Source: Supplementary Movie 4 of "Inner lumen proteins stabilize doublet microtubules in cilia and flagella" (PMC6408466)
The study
The authors use mutants of the green alga Chlamydomonas, which swims with flagella, to ask what two previously uncharacterized flagellar-associated proteins, FAP45 and FAP52, do in the axoneme, the microtubule core of the flagellum. They compare wild type with null mutants lacking one or both proteins.

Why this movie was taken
It is part of the description of swimming, here under a higher mechanical load. Log-phase cells are in TAP culture medium thickened with 7.5% ficoll (spelled "ficol" in the labels). Left panel: wild type. Right panel: the double mutant fap45fap52, lacking both proteins. The methods describe dark-field light microscopy with a high-speed camera at 600 frames per second; the playback speed of this file is not stated. There is no fluorescent marker: objects that scatter light appear bright on a dark background. The paper does not explain the fixed streaks or large faint discs. No clock or scale bar is printed.

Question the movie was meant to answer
How do cells of each genotype move in a viscous medium?

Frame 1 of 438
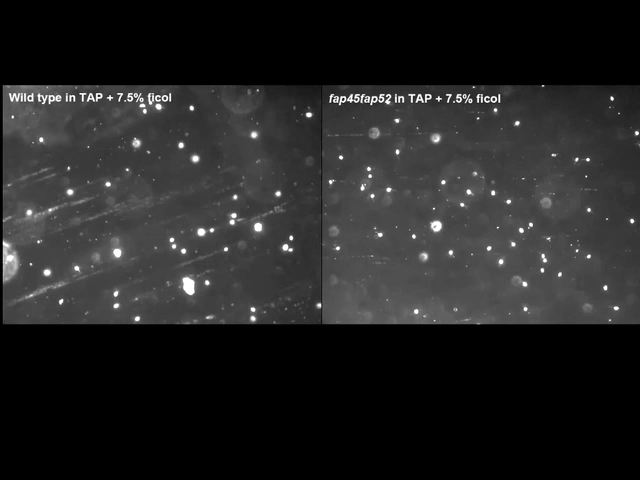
Each compact bright spot is probably a single Chlamydomonas cell, its body scattering light in dark field. The two flagella that drive it are not resolved on most cells, but beside several double-mutant cells a thin projection about a body width long is already visible, which is probably one or both flagella. In a normal cell, dynein motors slide the nine outer doublet microtubules of each axoneme past one another. Regulated, opposed sliding becomes bending, and the paired flagella typically pull the cell forward with a breaststroke at roughly 50-60 beats per second in ordinary medium. Structural work places FAP45 and FAP52 inside the B-tubule of the doublets [PMC6994238], so losing both might weaken the track that dyneins pull on rather than the motors themselves.

Ficoll tests this by raising viscous drag. At this scale inertia is negligible, so a cell advances only while its flagella generate thrust, and each bend must be made against greater resistance. An axoneme that copes in thin medium could falter here.

At the start, both genotypes are present as many scattered, mostly separate cells, with one larger irregular body among the wild type that may be a clump or undivided daughters. The double mutant is therefore not grossly aggregated, but a single frame cannot show which cells are swimming, and differences in spot size partly reflect focus.

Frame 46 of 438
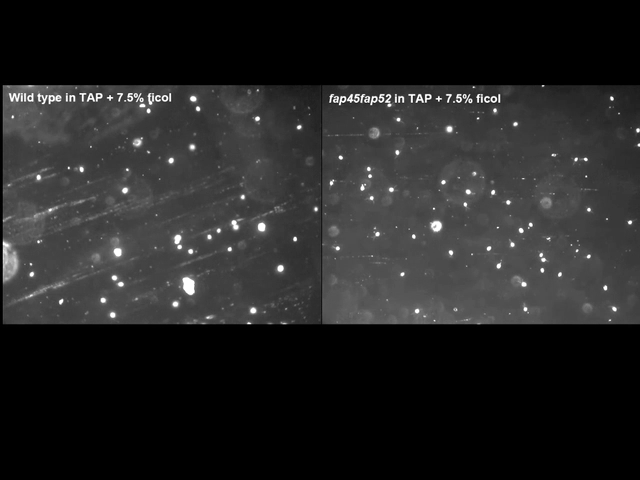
Most wild-type cells are swimming despite the added drag. Neighbouring cells follow smooth, separate headings, some straight and some curved, and one near the middle crosses about seven body widths. Many of the paths weave gently and regularly, as expected if a cell rolls about its axis while swimming along a helix, as Chlamydomonas is known to do [PMC7617974]. Flow would carry neighbours together, so their own flagella must be supplying this thrust. A minority, including the large irregular body, stay almost in place; several single cells only creep in one shared direction, as in slow passive drift.

In *fap45fap52* the balance is reversed: most cells barely shift, with a median displacement below a tenth of a body width. Two clearly travel, heading opposite ways and sharpening as they approach the focal plane, but each covers only about a quarter to half the distance of the fastest wild-type cells. The double mutant can therefore still propel itself, so its dyneins can still bend the axoneme under load.

Both movers began out of focus, so the still cells might be resting or stuck on the glass. However, several of them carry thin projections, probably flagella, that keep almost the same angle over successive frames, which suggests that their beat is weak or stalled.

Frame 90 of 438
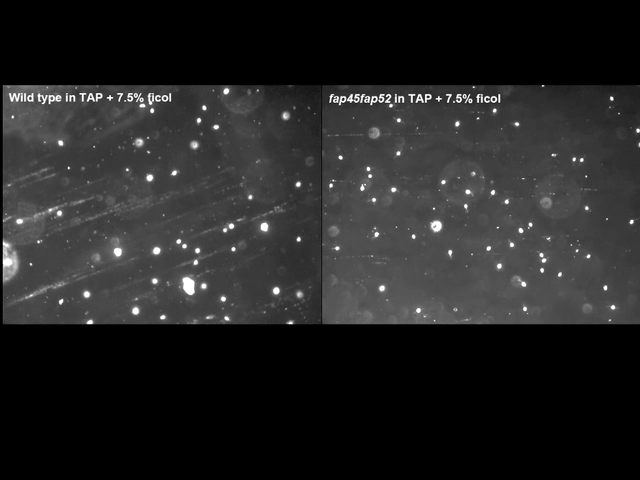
Wild-type swimmers keep up steady thrust through the ficoll. A large cell advances evenly past a neighbour it had overlapped, heading against the slow creep of nearby cells, so it is not being carried by flow. Two others descend near the clump; one briefly blurs and then sharpens, so it probably changed depth while swimming.

In *fap45fap52*, most cells hold the positions they already had, so this is not just a brief pause. The lower of the two earlier movers travels steadily for about four body widths, close to slower wild-type swimmers but less than half the distance of the fastest. The upper mover now shifts only a body width or two.

The deficit so far is therefore mainly fewer travelling cells, with none matching the fastest wild type. If doublets lacking both proteins are weaker, some axonemes may still generate useful bends. Several non-travelling mutants have turned on the spot since the last view, with their flagella-like projections now pointing elsewhere. Those cells are not rigidly glued down, although loose tethering by a flagellum is still possible.

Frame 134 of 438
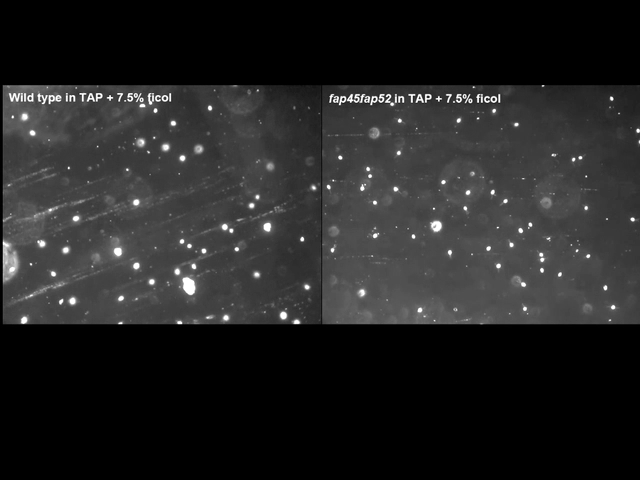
Wild-type flagella keep generating thrust through the ficoll, and each cell steers independently. Beside a cell that never moves, one neighbour sinks steadily past. Farther out, two swimmers pass head-on in opposite directions, and another cell curves from a sideways to a more upward track. Flow could not produce these mixed headings. The curving path probably reflects a slight imbalance in thrust between the cell's two flagella.

In *fap45fap52*, the clearest traveller, apparently the same lower mover, covers only three to four body widths. A fast wild-type cell entering from the edge covers more than five in about two-thirds of that interval. The mutant advances fairly evenly without an obvious stop, so it probably sustains its beat but gains less ground per unit time, from weaker strokes, slower beating or both.

Most other mutant cells hold position or creep by less than a body width. Stillness alone cannot separate adhesion from failed beating, because Brownian motion hardly displaces a cell this large in thickened medium.

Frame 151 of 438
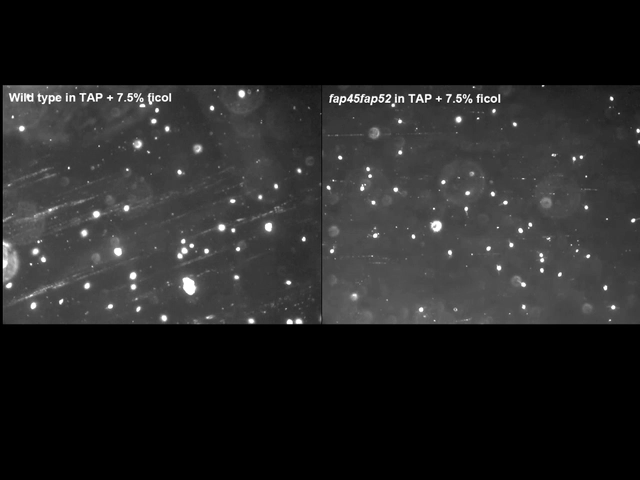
Wild-type cells keep steering as independent swimmers at steady speed. Two on nearly opposite headings halve the gap between them, one gaining nearly three body widths while the other covers roughly half that and bends downward. Nearby, two cells climb diagonally by about three widths past a neighbour that stays put. Two more ascend together from beside the clump to join a resting pair. That gathering is probably chance: both advance evenly and the resting cells do not respond, so nothing here suggests adhesion or attraction.

In *fap45fap52*, most cells again hold position. The lower mover is the only clear traveller and gains just one body width, about a third of what typical fast wild-type swimmers cover in the same interval. The upper mover stays almost exactly where it was while staying in focus, so it has probably paused or is beating without net effect. Mutant movers are therefore both rare and slow here, and at least one does not thrust continuously.

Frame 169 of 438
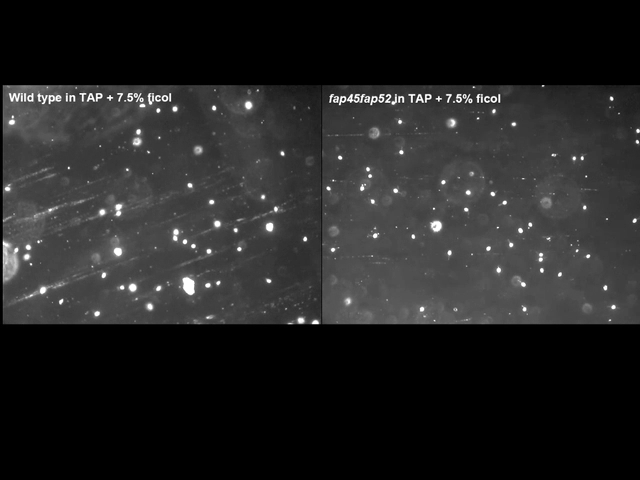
Wild-type cells keep thrusting steadily through close encounters. The two cells that rose to the resting pair slip past it, ending about two body widths above their starting points, while the pair stays put. That supports reading the gathering as chance rather than adhesion. The opposed swimmers also meet and pass side by side. Each bends slightly away at closest approach, which could be a hydrodynamic or flagellar-contact effect, but one pass cannot separate that from ordinary curving. Another cell emerges from the clump's edge and swims off; it may have passed behind the clump or detached from it. A smaller swimmer beside a large cell travels nearly two widths, then almost halts, so thrust is not always continuous.

In *fap45fap52*, the two clearest movers gain only one to one and a half widths, against three to four for several wild-type cells. One defocuses into a ring, probably leaving the focal plane, so its path is underestimated. Slower mutant travel therefore remains possible alongside fewer travellers.

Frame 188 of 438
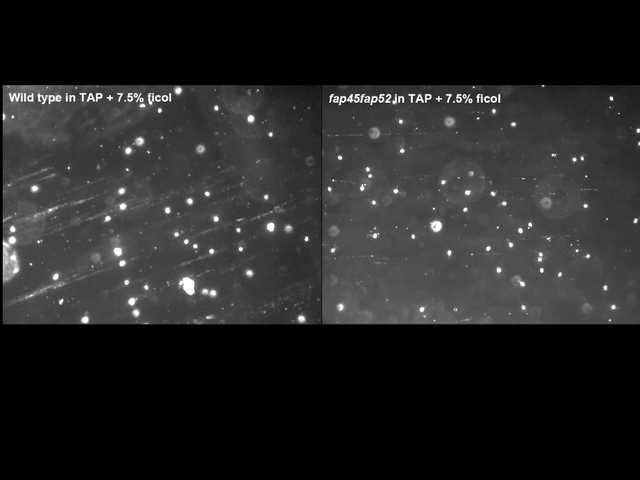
Wild-type cells keep doing work against the ficoll, though not all continuously. Where three cells had converged, one climbs steadily for four to five body widths. A second advances about one width, then stops and slips slightly back, while the third leaves more slowly on a downward course. Such separate paths support chance crowding. The stalled cell has probably paused its beat or turned out of plane. Another swimmer crosses a resting cell near the top and emerges on the other side with no sign of sticking, and one passes the large stationary cell while blurring into a ring.

In *fap45fap52*, the two clearest movers again gain little ground in plane: one only a fraction of a width, the other one to two. The first blurs further while the second sharpens, with their neighbours' focus unchanged. Opposite changes argue against focus drift or shared sinking, so probably at least one is swimming in depth. Their in-plane displacement therefore still underestimates propulsion, but most other mutant cells remain nearly fixed.

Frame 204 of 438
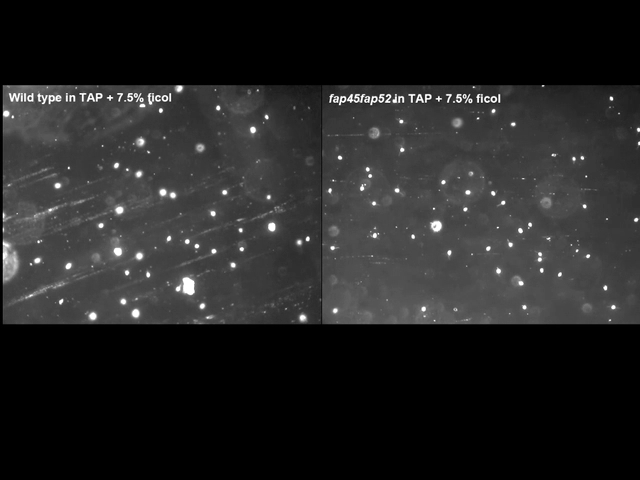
Wild-type flagella are still driving fast, independently steered travel through the ficoll. Two swimmers above the middle of the field close on each other, one climbing and the other moving sideways and blurring briefly into a ring. The sideways swimmer then sharpens and curves upward, so both end climbing close together. Its turn could be a hydrodynamic interaction or ordinary curving while changing depth. The two cells beside the clump part company: one swims away downward while the other meets the clump and is lost against it, passing behind it or stopping there. Typical swimmers gain about two to three body widths.

In *fap45fap52*, only two cells clearly shift, each by about one width in roughly opposite directions, so drift is unlikely. The upper one stays a ring of similar size, suggesting little change in depth, so its short in-plane path is probably close to its true path. That strengthens the case for slower propulsion as well as fewer travellers, though whether its beat is slower or its strokes weaker cannot be seen.

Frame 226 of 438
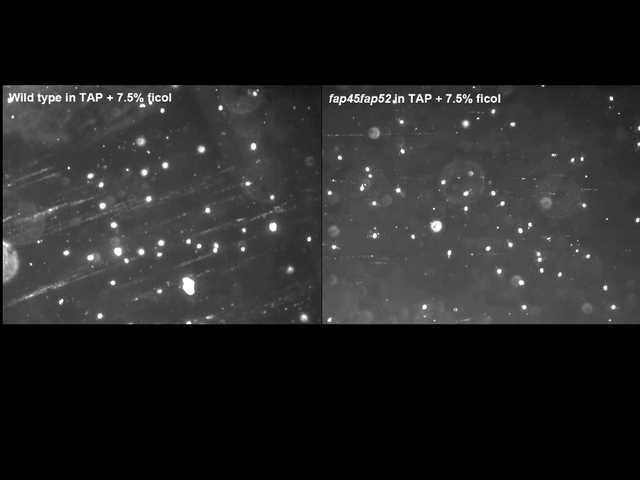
Wild-type flagella keep producing thrust while changing its direction. The two swimmers that had been climbing together now separate: one climbs three to four body widths, while the other crosses beneath it and travels sideways nearly as far, so their shared heading was only brief. Above them, a third cell rises, slows, then turns and creeps back down, probably through altered or unequal flagellar beating. A swimmer emerges on the far side of the clump within a few frames of the other cell's loss against it and leaves steadily, so that cell very probably passed behind or over the clump without sticking. Another hovers at the edge for many frames, then disappears against the clump.

In *fap45fap52*, two cells still travel. The lower mover covers one to two widths and sharpens as it nears the edge of the field, keeping the slow, even pace it has had from the start. The upper, ring-shaped cell advances about one width and sharpens to a compact spot while a nearby ring stays unchanged, so it is probably swimming through depth, which weakens my claim that its in-plane path was nearly its true path. Most other mutants hold position, so the shortage of travelling cells remains the firmer difference.

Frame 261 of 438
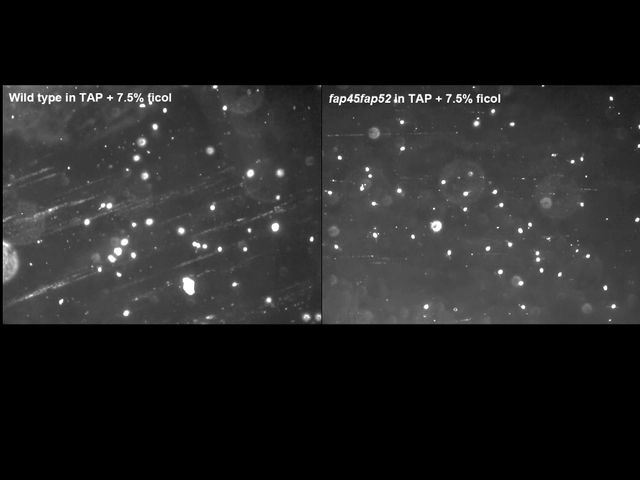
Wild-type flagella keep up thrust and steer independently through the ficoll, even in crowds. One cell travels sideways, then curves into a climb, covering about seven body widths; another descends past a resting neighbour. A swimmer skims over the large stationary cell and leaves its far side, again arguing against sticking. Two others meet and separate, but the climbing one bends aside and slows while its partner keeps going. Brief contact or hydrodynamic coupling could explain that, as could an unrelated change of beat. A cell also emerges from the clump's edge and swims away; if it is the one that vanished there, it passed behind rather than adhering.

In *fap45fap52*, the lower mover leaves the field, and one cell near the top advances evenly for nearly two widths, roughly a quarter of the fastest wild-type path. It therefore still makes propulsive strokes, though swimming in depth may hide some distance. Most others shift by only a fraction of a width. Several of these carry thin projections, in one case a forked pair, that are probably flagella and hold nearly the same angle for many successive frames. A vigorous beat should blur or sweep such projections, so weak or stalled bending is now the likelier cause of stillness in these cells, though beating at a rate matched to the frame interval could also look steady.

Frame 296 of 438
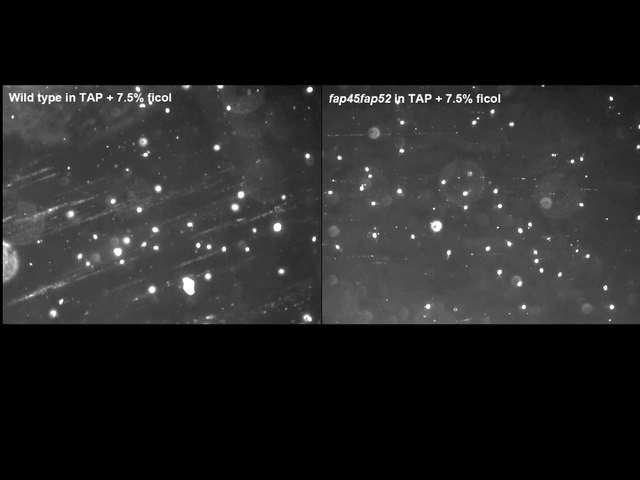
Wild-type flagella hold an even thrust in the ficoll even when other cells come close. Two swimmers on opposed headings pass within about a body width, and neither slows: one keeps straight for five to six widths while the other curves gently downward. A third swimmer crosses beside the large resting cell and a neighbour, then continues at the same pace. These encounters weaken my earlier suggestion that close contact slows a swimmer, so that cell probably changed its own beat. One cell also leaves a near-stationary trio and descends toward the clump, again a matter of individual activity.

In *fap45fap52*, even the cell near the top that had advanced two widths now gains about one or less, and almost every other cell shifts only a fraction of a width. Intermittent or weakened beating could explain that mover's decline, as could a turn out of plane. The gap from wild type is wide, though its size assumes both panels play at the same rate.

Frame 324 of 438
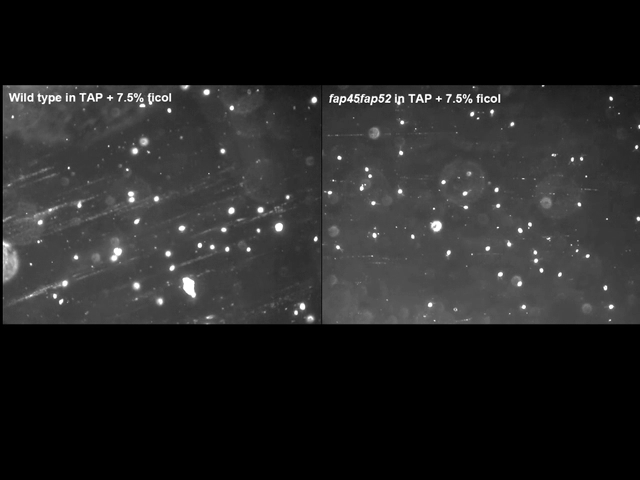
Wild-type flagella keep pushing cells through the ficoll, and individual cells can switch that thrust off. Two swimmers above a row of four non-swimming cells travel the same way for about three and four to five body widths. The row itself creeps that way by half a body width or less, as in slow shared drift, so flow is far too slow to carry the swimmers. A third cell starts in that direction, bends downward, then halts while another climbs past several widths away. Reduced beating or a turn out of plane could explain the halt. One swimmer passes across the large resting cell and reaches its far side, while another slows toward the clump and merges with its lower edge, where it may have stopped or gone behind.

In *fap45fap52*, the cell near the top rises a little over one width. Its earlier decline was therefore temporary, fitting intermittent or weak propulsion rather than permanent failure. No other cell shifts by more than about half a width, and most scarcely move. The shortage of travelling cells persists, and the thin, slowly reorienting projections on several still cells point to feeble flagellar bending as one cause.

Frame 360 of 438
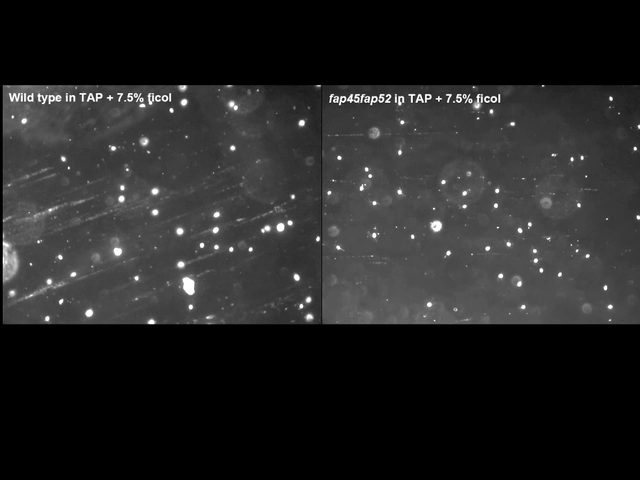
Wild-type flagella keep pulling cells through the ficoll past one another. Above the clump, a climbing cell overlaps a descending one, then separates and gains five to six body widths, while its partner sinks about two and briefly blurs into a ring, so it probably changes depth. Two opposed swimmers above the resting row of four also pass within about two widths, both still moving. These clean separations again argue against sticking.

A cell reappears at the clump's lower edge, hovers there, then starts to leave. If it is the one that merged there earlier, any attachment was temporary; weak thrust or travel in depth could also explain the pause.

In *fap45fap52*, the cell near the top rises another one and a half widths or so, gradually, and broadens as it loses focus. This supports slow but persistent beating rather than a single burst. Nearly all other mutants hold position, so few cells produce visible net propulsion. Those showing flagella-like projections probably bend them too feebly to advance, while others that show none and do not move at all may be stuck or inactive.

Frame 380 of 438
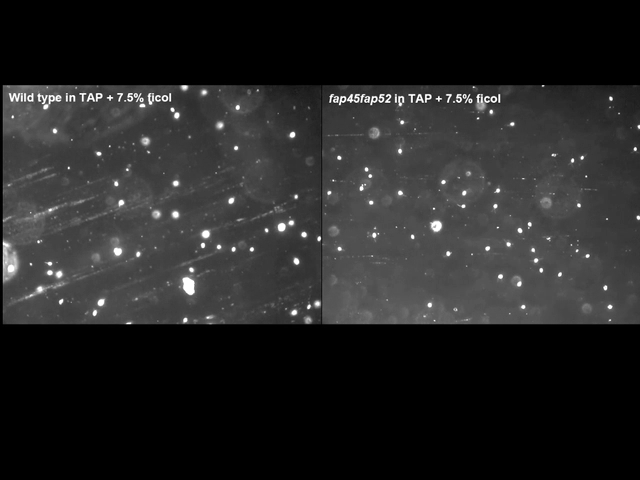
Wild-type flagella can redirect thrust as well as sustain it in the ficoll. Two neighbouring cells that began one above the other leave on nearly opposite headings, by about two and a half and one and a half body widths, while the row of four close by stays almost put. Farther from the clump, one cell creeps down about a width, then turns and climbs partway back. Another moves slightly sideways, reverses and blurs into a ring, so it probably tilts through depth as a third swimmer rises steadily beside it. Unequal beating of the two flagella, or rotation of the cell, could produce these turns. One more swimmer crosses the large resting cell and emerges beyond it, while another slows at the clump's upper edge.

In *fap45fap52*, the cell near the top now slides sideways only about a width, gradually, while broadening further, so it is probably still propelling itself partly through depth. Nearly all the others stay within half a width, so no sustained travel is evident. Several keep visible flagella-like projections, so at least those cells have not simply shed their flagella.

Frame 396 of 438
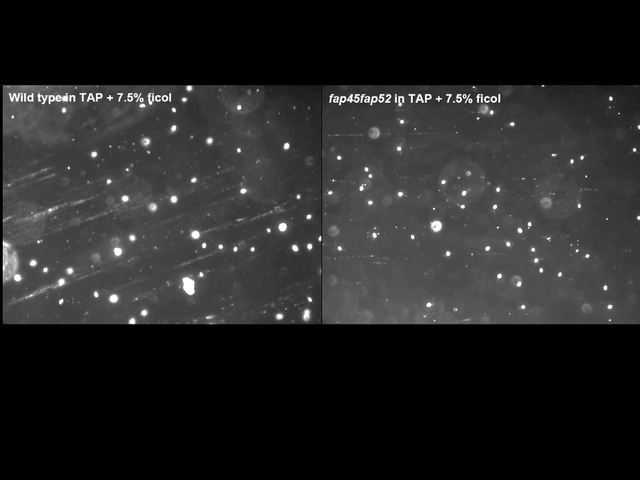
Wild-type flagella keep separating crowded cells in the ficoll. Near the edge, four cells that began within a few body widths of one another fan out. One heads outward while two travel the opposite way, so independent thrust, not flow, parts them. A nearby pair first draws side by side, then moves apart. Near the row of four, which shifts by less than a third of a width, a large cell slides steadily sideways while swimmers above it gain about two widths on different headings. Another cell moves about a width while staying a blurred ring, so it keeps its out-of-focus depth as its neighbour climbs past in focus. The cell at the clump's upper edge shifts by only one to two widths, so whether it is held there or merely idling is unclear.

In *fap45fap52*, the cell near the top creeps less than its own blurred width and now drifts slightly downward, perhaps from weak, poorly directed beating. Nearly every other cell stays within a fraction of a width, extending the same deficit.

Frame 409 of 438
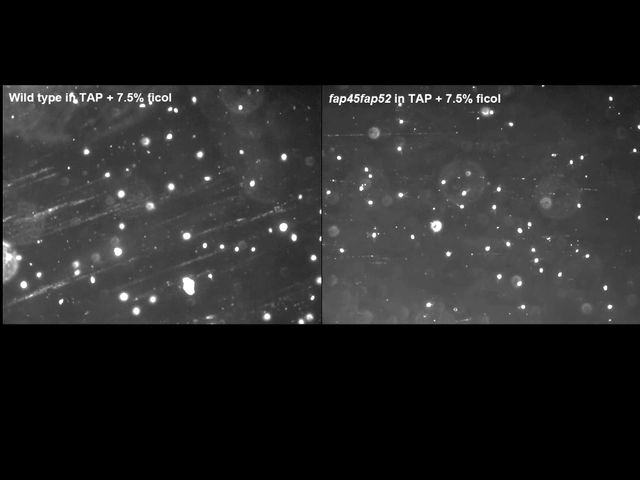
Wild-type cells convert flagellar thrust into steady, individually aimed travel. Well to one side of the clump, a visibly oval cell climbs about two body widths with its long axis along its path, fitting an anterior pair of flagella pulling the body forward. Farther out, one cell catches up with a neighbour, and both then climb almost in parallel without touching. Two cells beyond the row of four part on opposite headings by about one and a half widths each, while the row and the large resting cell hold almost still, so flow is not moving them.

The cell at the clump's upper edge moves about a width or more away while fading from focus. It was therefore probably idling or swimming weakly there, not firmly held.

In *fap45fap52*, no cell clearly swims. The cell near the top creeps down by less than its own width until it overlaps a still neighbour, and others shift by fractions of a width. With thin projections visible on several of them, feeble beating on the spot is a reasonable reading, but cells loosely tethered by a flagellum could jiggle similarly.

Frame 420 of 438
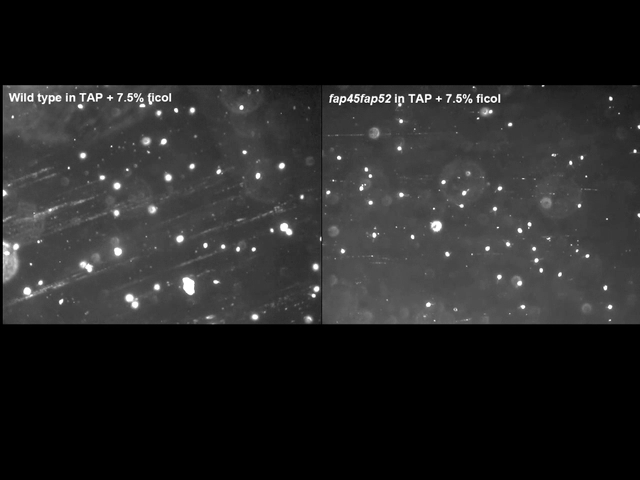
Wild-type flagella bring several swimmers together through the ficoll, each under its own thrust. Away from the clump, three neighbours converge until their images merge: one climbs about a body width or two while the other two move sideways toward its path, the lower one faster. Elsewhere, a smaller cell closes diagonally on a larger, almost stationary one until they overlap. Earlier crowds parted cleanly, so these meetings are probably chance. Overlap in projection cannot show whether the cells touch, and the interval ends before they could separate. Nearby, isolated cells climb about two widths while the row of four and the large resting cell stay put, so neither flow nor a general pull drives the convergence.

In *fap45fap52*, nearly every cell, including the one near the top, shifts by only a fraction of a width. Few mutants are therefore producing useful net thrust under this load, but stillness cannot distinguish an axoneme that fails to bend effectively from one that is inactive or attached to the glass.

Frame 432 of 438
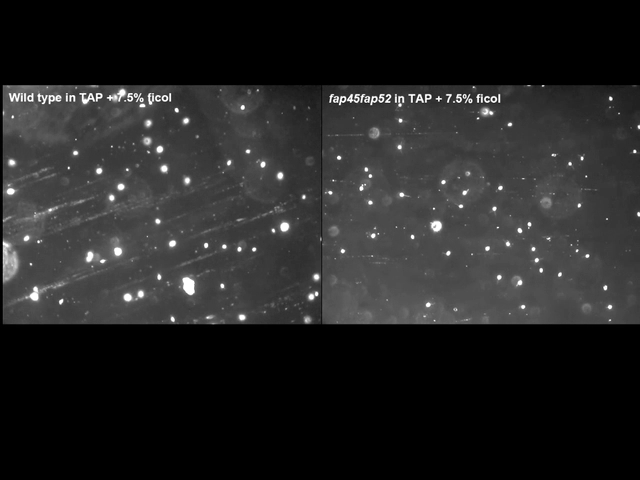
Wild-type cells keep swimming independently through the ficoll to the end of this stretch. Of the three cells that had converged, one leaves by about two body widths while the other two still overlap. The separation supports chance crowding for the departing cell but leaves contact between the other two unresolved. Above them, two swimmers about three widths apart pass each other on opposite headings, one rising and one descending, and a third cell climbs about two widths toward a nearly still one. Another moves off as its blurred ring sharpens to a small spot, while the large cell nearby stays unchanged, so it is probably swimming through depth. A swimmer beside the large resting cell disappears against it, either crossing or stopping there.

In *fap45fap52*, no cell clearly travels; a few creep by a fraction of a width. The deficit in net propulsion therefore persists, consistent with ineffective axonemal bending under load.

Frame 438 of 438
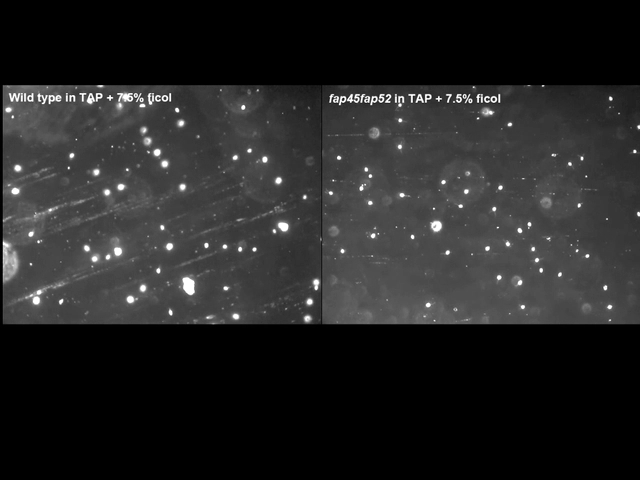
Wild-type flagella keep generating thrust to the last frame. The two cells that were still overlapping come apart, one climbing about a width away, so they had not stuck together and their crowding was probably chance. Higher up, two neighbours close their gap from opposite sides, one descending as the other climbs, while the row of four stays put, so flow is not moving them. The swimmer lost against the large resting cell begins to show as a bulge on the side opposite its entry, so it is probably crossing rather than sticking, though the movie ends before it clears.

In *fap45fap52*, nearly every cell holds its position, with shifts well under a body width. Over the whole movie, two mutants clearly travelled, so dynein-driven bending can survive without both proteins, but net swimming under this load is much rarer. Weakened doublets are a plausible cause. Many of the others crept or turned on the spot with thin projections, probably flagella, that swung only slowly, which favours feeble bending over firm attachment for those cells. A smaller group never moved and showed no projections, so they may be stuck, inactive or without flagella. Beat recordings at higher magnification would test this.

